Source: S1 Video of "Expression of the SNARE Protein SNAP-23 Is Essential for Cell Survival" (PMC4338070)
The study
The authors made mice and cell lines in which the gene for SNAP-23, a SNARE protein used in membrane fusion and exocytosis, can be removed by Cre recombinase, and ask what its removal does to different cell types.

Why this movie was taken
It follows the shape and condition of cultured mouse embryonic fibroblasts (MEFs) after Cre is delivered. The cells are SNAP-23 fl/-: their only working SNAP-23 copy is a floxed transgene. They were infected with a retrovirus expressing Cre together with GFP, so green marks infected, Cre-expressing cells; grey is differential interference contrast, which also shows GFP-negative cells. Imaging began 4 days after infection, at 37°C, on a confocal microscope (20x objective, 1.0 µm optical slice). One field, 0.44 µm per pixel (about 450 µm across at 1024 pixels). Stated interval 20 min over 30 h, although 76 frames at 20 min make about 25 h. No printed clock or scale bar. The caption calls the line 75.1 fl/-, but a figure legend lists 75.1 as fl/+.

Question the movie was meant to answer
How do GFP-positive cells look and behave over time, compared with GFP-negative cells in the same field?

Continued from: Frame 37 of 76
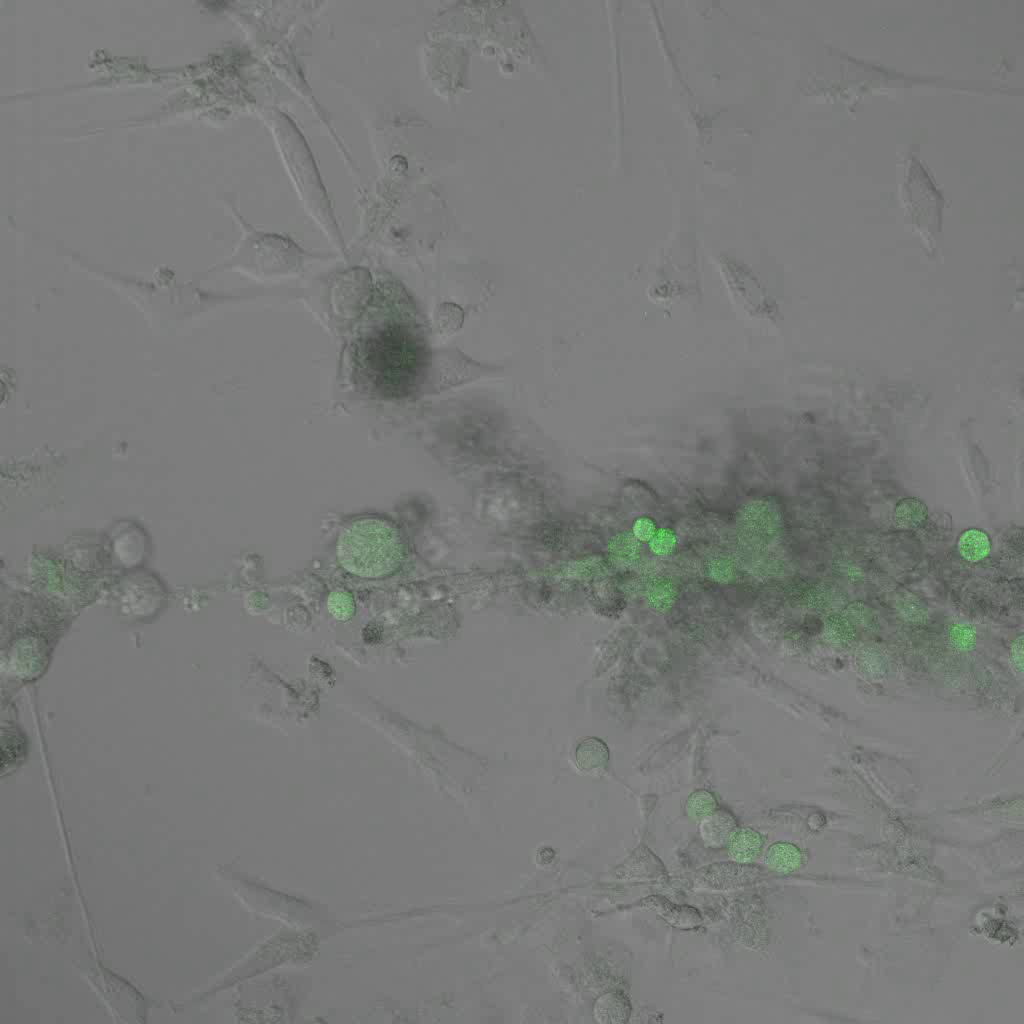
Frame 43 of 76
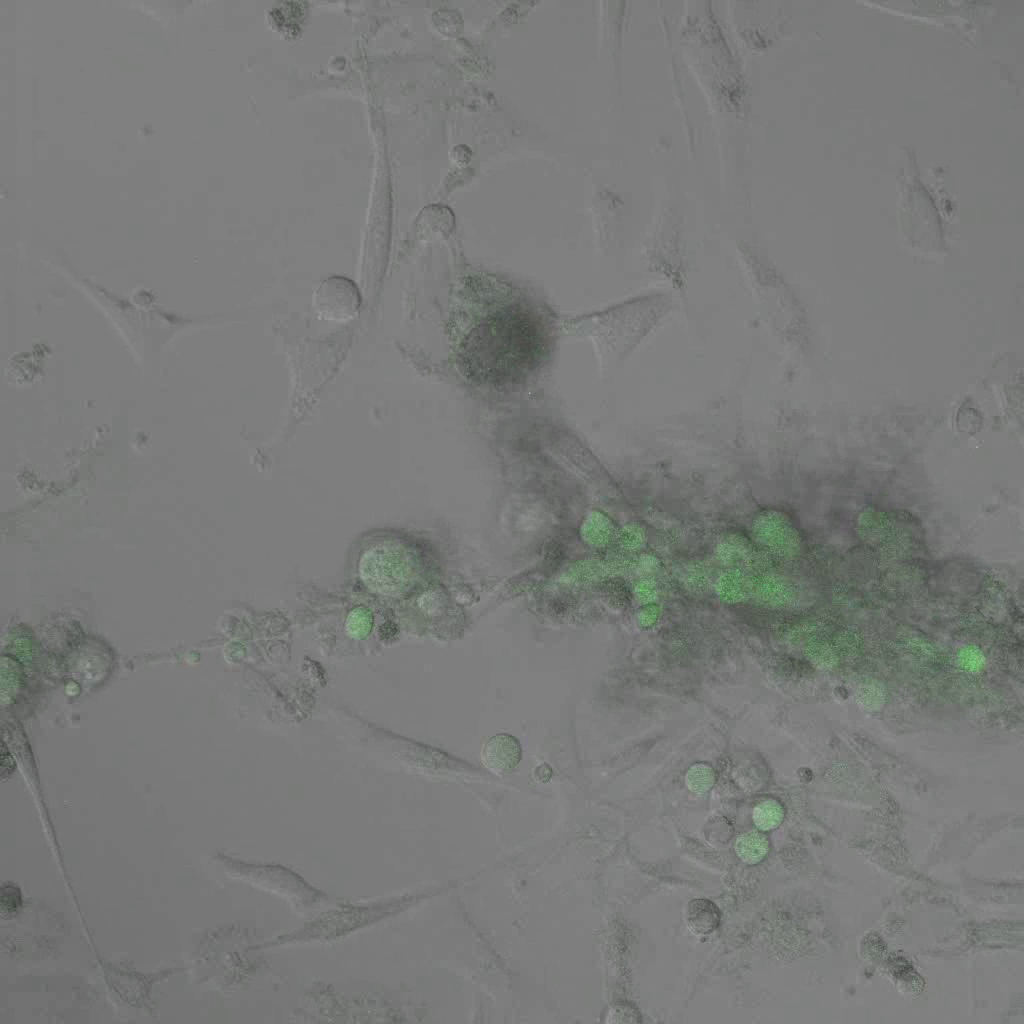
Adherent fibroblasts are probably towing the dark cell mass. Over two hours it travels nearly 50 µm, and the GFP-negative cell ahead of it lengthens, then fans into a broad front joined to the mass by a narrow neck. The mass moves toward that cell rather than along the column to the central clump, so traction at the fan's front explains it better than column contraction, though failing left-hand anchors may help. There, the GFP-negative cell that had been stretched becomes a smooth sphere within one interval and stays round without dividing, as expected after loss of adhesion; unusually long mitosis is less likely.

The infected cells travel but show no clear respreading. The lower chain regroups while its GFP-positive members stay round, and another sphere glides about 40 µm to the tip of a GFP-negative spindle, probably as its passenger. In the clump, blurred GFP-positive cells regain distinct round outlines, supporting movement through the optical slice rather than lysis. The big sphere on the strand dims in the last interval, for which leakage or refocusing is possible.

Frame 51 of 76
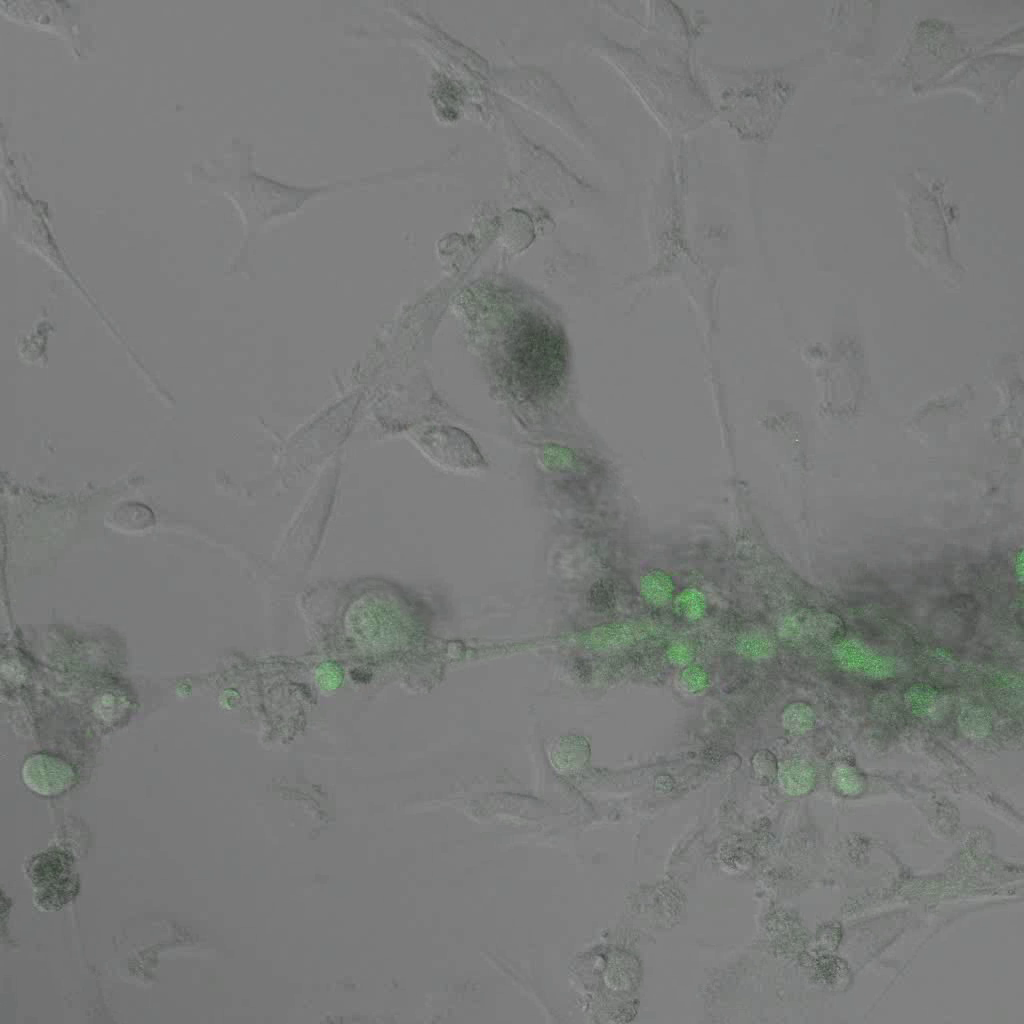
GFP-negative fibroblasts are still remaking their anchors, while the infected spheres are carried about and show no free respreading. The fan cell by the dark mass loses its front early. The mass creeps on for another 20 minutes, then settles about 20 µm back toward the clump, as expected if that cell had been towing it. Late in the interval, another GFP-negative cell spreads along the clump's upper side, beneath a long taut process from above, probably making a new anchor where the clump tore free.

The lower GFP-positive cells move about 35 µm toward the clump and stay round. Another climbs the column toward the dark mass, probably as a passenger. Within the clump, GFP-positive cells are drawn out along its axis, one into the strand, but pull from neighbours could explain that.

The big strand sphere still holds GFP, arguing against complete lysis. The GFP-negative sphere by the mass flattens within about an hour, beside spread neighbours and with no cleavage furrow visible, so respreading fits better than my lasting adhesion loss or a slow mitosis. Below left, GFP-negative spindles retract or leave.

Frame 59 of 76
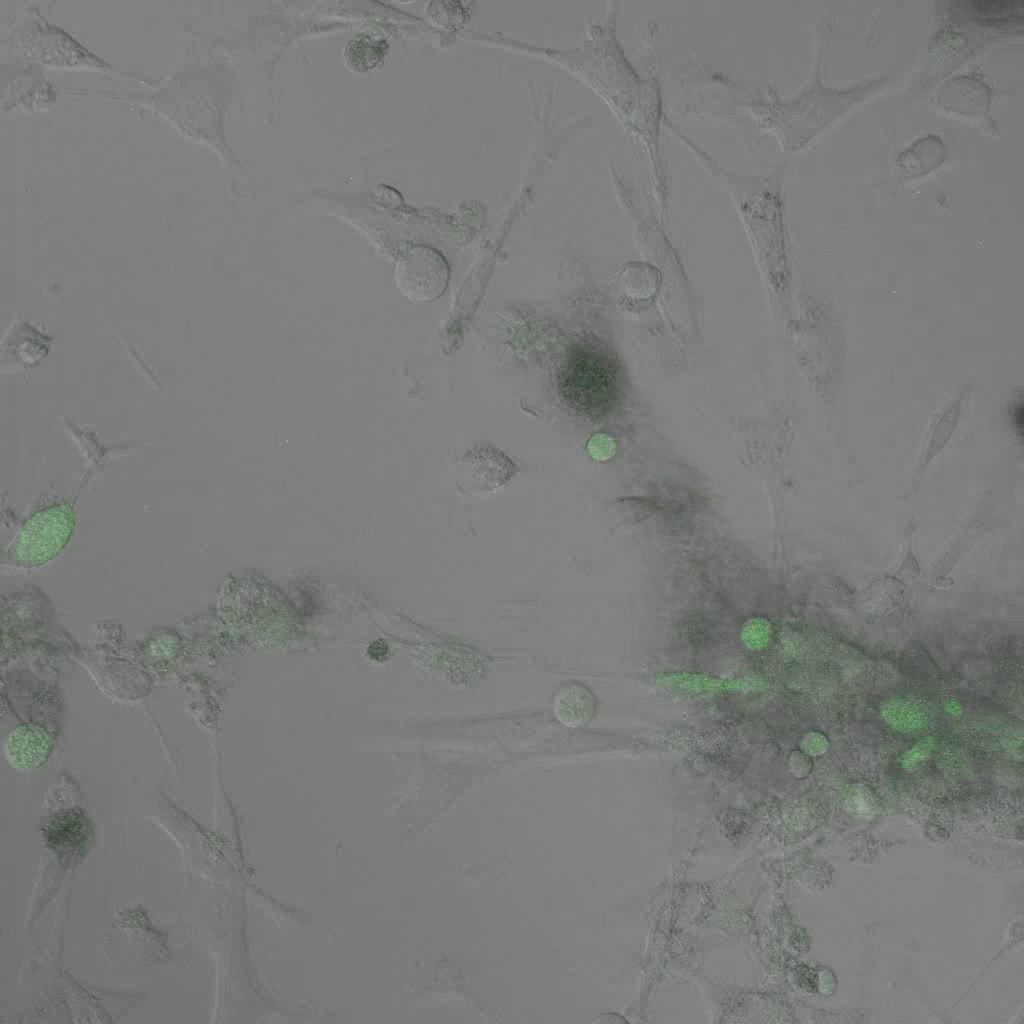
The tissue's main left-hand tether gives way, and its stored tension is released in both directions. For two hours of the interval the strand holds, yielding slowly at the end. Then, within a single 20-minute step, the granular bodies and GFP-positive sphere on its left jump about 55 µm away, while the clump's tip and its infected cells recoil about 20 µm the other way. A small dark cell and a granular fragment are left between them, joined by fine fibres. The stretched GFP-positive cell at the clump's tip narrows to a pointed spindle, a shape probably imposed by neighbours.

A GFP-negative cell on the clump's upper edge rounds to an oval, becomes two-lobed 20 minutes later, and is then replaced by two abutting round bodies. This is the best candidate for division so far, though two overlapping cells could look similar and the daughters cannot be followed securely.

Infected cells still show no clear respreading: the one in the column rounds and stays round, although a tapered one enters at the left. The big strand sphere loses its smooth outline and most GFP early, becoming granular. My argument against its lysis no longer holds; death now looks likely. Below, GFP-negative fibroblasts occupy open substrate with long processes.

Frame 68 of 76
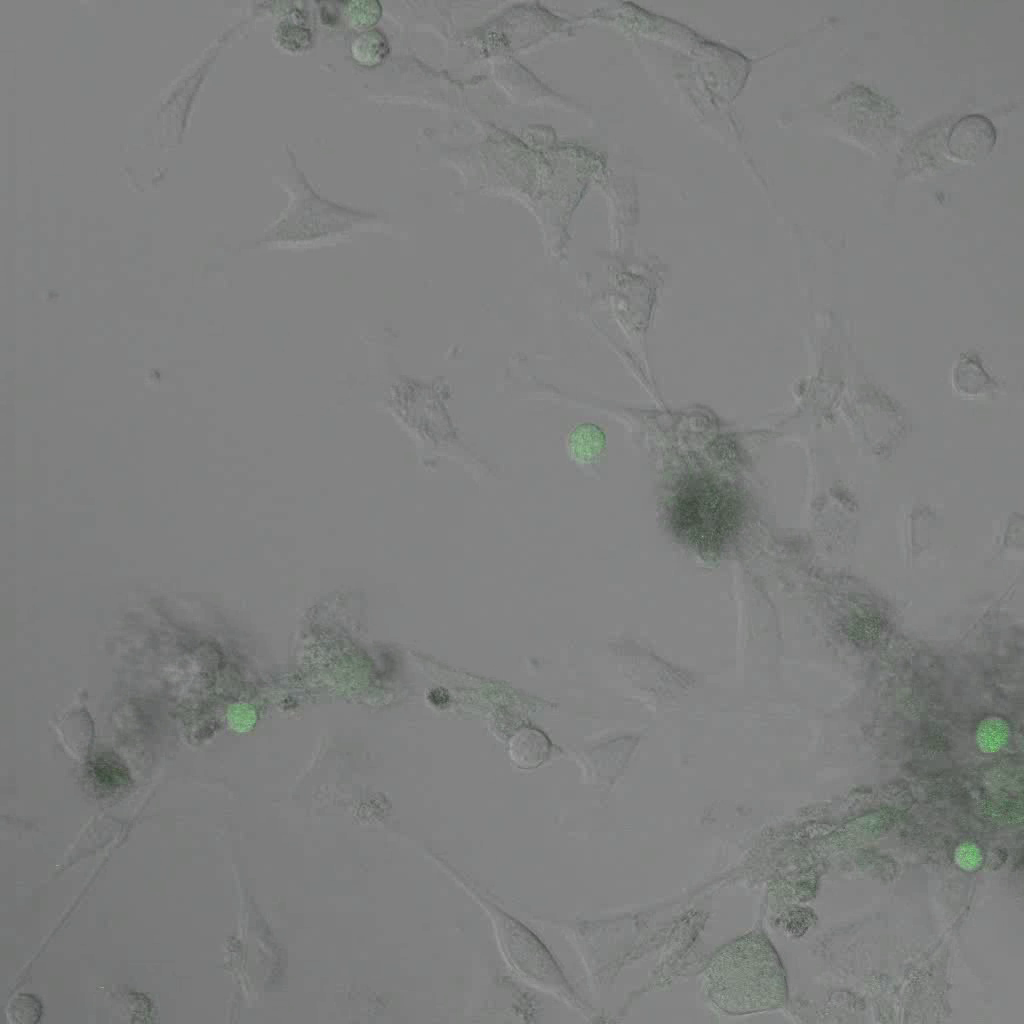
The last fibres holding the clump's left side fail, and the tissue recoils, then relaxes. Its GFP-positive spindle still trails a fibre as it is dragged about 25 µm in 20 minutes. In the next interval the fibre is gone and a rounded GFP-positive body, probably the same cell, lies nearly 40 µm further along. Movement then slows, as in a stretched viscoelastic tissue released from load. Rounding on release supports the idea that outside tension imposed its shape.

The long GFP-negative fibroblast linked to the clump shortens in that same step, but flat, angular GFP-negative cells occupy that area later, suggesting respreading or immigration. Above, another changes from a spindle to a three-pointed cell.

The dark mass is drawn nearly 80 µm toward the clump. The GFP-positive sphere beside it deforms briefly, then is left behind, round and isolated, so their contact was weak. A broad, weakly GFP-positive cell tapers into the clump from below, still tethered, though SNAP-23 loss in any one cell remains unproven.

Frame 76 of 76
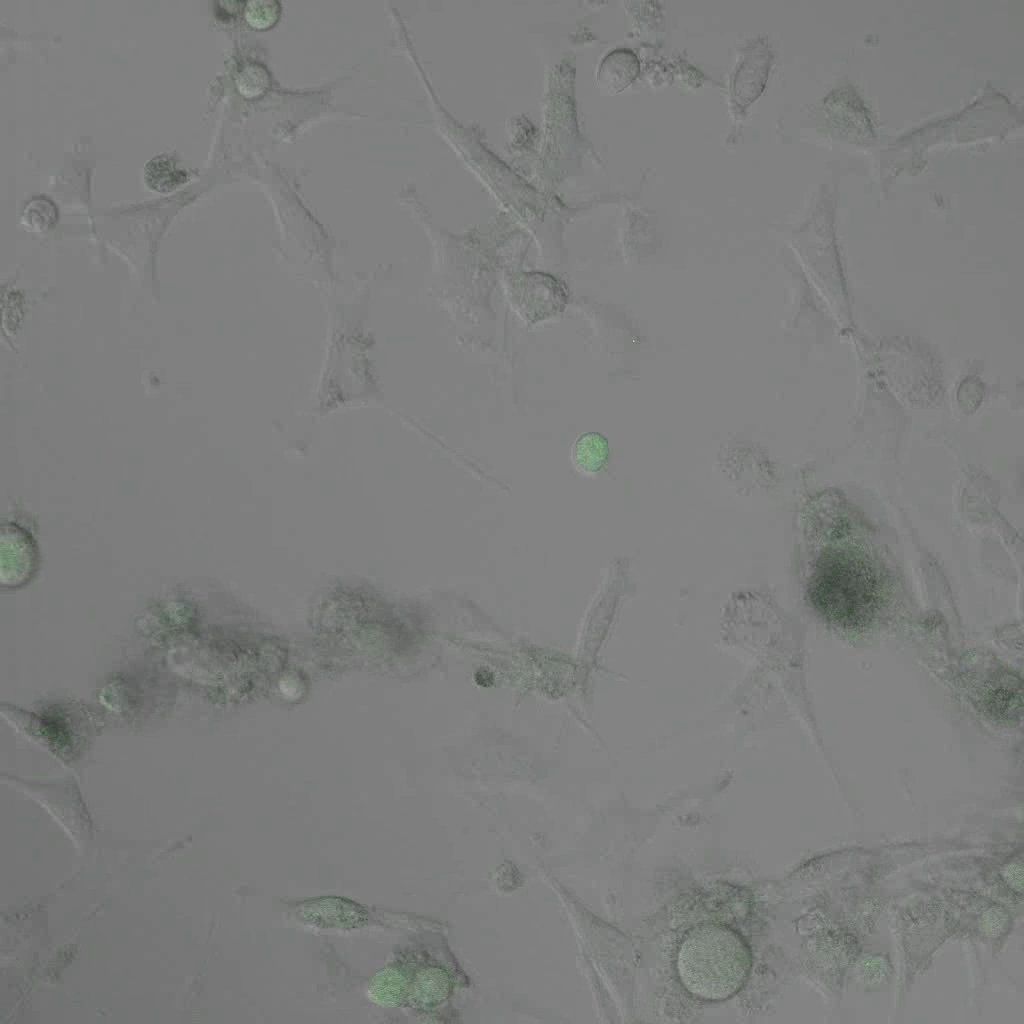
The infected cells end the movie mostly round and failing, while many GFP-negative fibroblasts remain adherent and mobile. The broad GFP-positive cell I called still tethered loses its taper within 20 minutes, passes through an oval and ends as a smooth sphere more than 30 µm across, so cortical tension has overcome its adhesion; no division is visible. On the left strand, another GFP-positive sphere loses more than half its GFP in one interval and most of it within 40 minutes, yet keeps a sharp outline, making membrane permeabilisation and GFP leakage likelier than a focal shift. The isolated sphere keeps its GFP and never spreads. One infected spindle appears below, then shortens and thickens.

By contrast, a GFP-negative granular cell polarises and crawls away behind a long tail, and a round one by the strand elongates. Above, others make a spread network.

The clump and its brightest spheres leave the field, towing the dark mass quickly before it slows. SNAP-23 loss remains plausible, but this field alone cannot exclude Cre or viral toxicity.

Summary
A fibroblast's shape reflects a balance: integrin adhesions and renewed surface membrane keep it spread, while cortical actomyosin tension pulls it round. In this culture, most Cre/GFP-positive cells were already round and clumped at the start, four days after infection. The remaining spread ones gave way at different times, often within one 20-minute interval: a long spindle by 40 min, the brightest cell at about 8 h, and a left-edge spindle at about 10 h. Many round cells kept GFP for hours, so loss of spreading generally preceded membrane rupture; a few later turned granular or pale, suggesting death. Several cells that dimmed or vanished had probably only left the optical slice, since some came back.

GFP-negative fibroblasts also rounded or died, but some respread, crawled and made new anchors. The clump behaved as a tensed tissue, probably pulled by adherent cells and carrying round infected passengers. Its upper side tore free near 11 h; its left strand parted in one step near 18.7 h and the last fibres went near 20.7 h. It had left most of the field by about 24 h. Times assume 20-minute intervals.

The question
GFP-positive cells were mostly round, clustered and passively carried, and spread ones tended to collapse; none securely respread on open substrate, the best candidate being one cell at frames 9–10. GFP-negative cells were more often flat, polarised and motile. Frames 1, 13 and 37 show the contrast; frames 1–3, 23–25 and 29–32 show collapses, and frame 76 the end state, with one GFP-positive spindle remaining.

The movie answers the descriptive question partly. Most infected cells had rounded before imaging, many left the field or slice, and dead cells that leaked GFP could count as negative. By itself it cannot attribute the difference to SNAP-23. The study's other recordings help. A second fl/- field with the same virus also shows round GFP-positive cells gathering into contracting clumps. A mock-infected field of the same line stays a nearly continuous flat layer. In two fields of a fl/+ line given the same GFP-Cre virus, GFP-positive cells stay large and flat: at most three separate round ones were counted in any sampled frame, against 19–26 here during the first 6 h. Cre or viral toxicity alone is therefore an unlikely explanation, although that is a different cell line, infection dose may differ, and no rescue is shown in these recordings. The captions of the other movies consistently call 75.1 fl/- and 75.2 fl/+, so the conflicting legend may be the error.

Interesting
1. Round cells can keep GFP for hours: the isolated sphere holds a steady signal for about 3 h to frame 76. Adhesion may fail well before death, perhaps because integrins or membrane do not reach the surface. In other cells, blocking the SNARE complex that contains SNAP23 impeded integrin delivery and reduced spreading [PMC2925818]. Retention is clear; the cause here is a guess. Surface-integrin staining, replating on fibronectin, and live caspase and permeability dyes, with SNAP-23 re-expression, would test it.

2. Some weakly GFP-positive spheres reach about 28–33 µm across, against 16–17 µm for the brightest and the isolated spheres (frames 37 and 76). Both large ones had just rounded up from oval or broad, spread shapes, so large cells, perhaps after failed cytokinesis or fusion, fit better than slow swelling during death. The size is fairly certain, the explanation not. Nuclear and membrane labels with volume imaging would distinguish these.

3. The clump moves, tears and recoils as one tissue (frames 25–37 and 56–68), so uninfected fibroblasts may mechanically dislodge weakened neighbours. I am moderately confident. Laser cutting, traction-force imaging, myosin inhibition, and sparse or sorted cultures would test whether collapse is cell-autonomous.

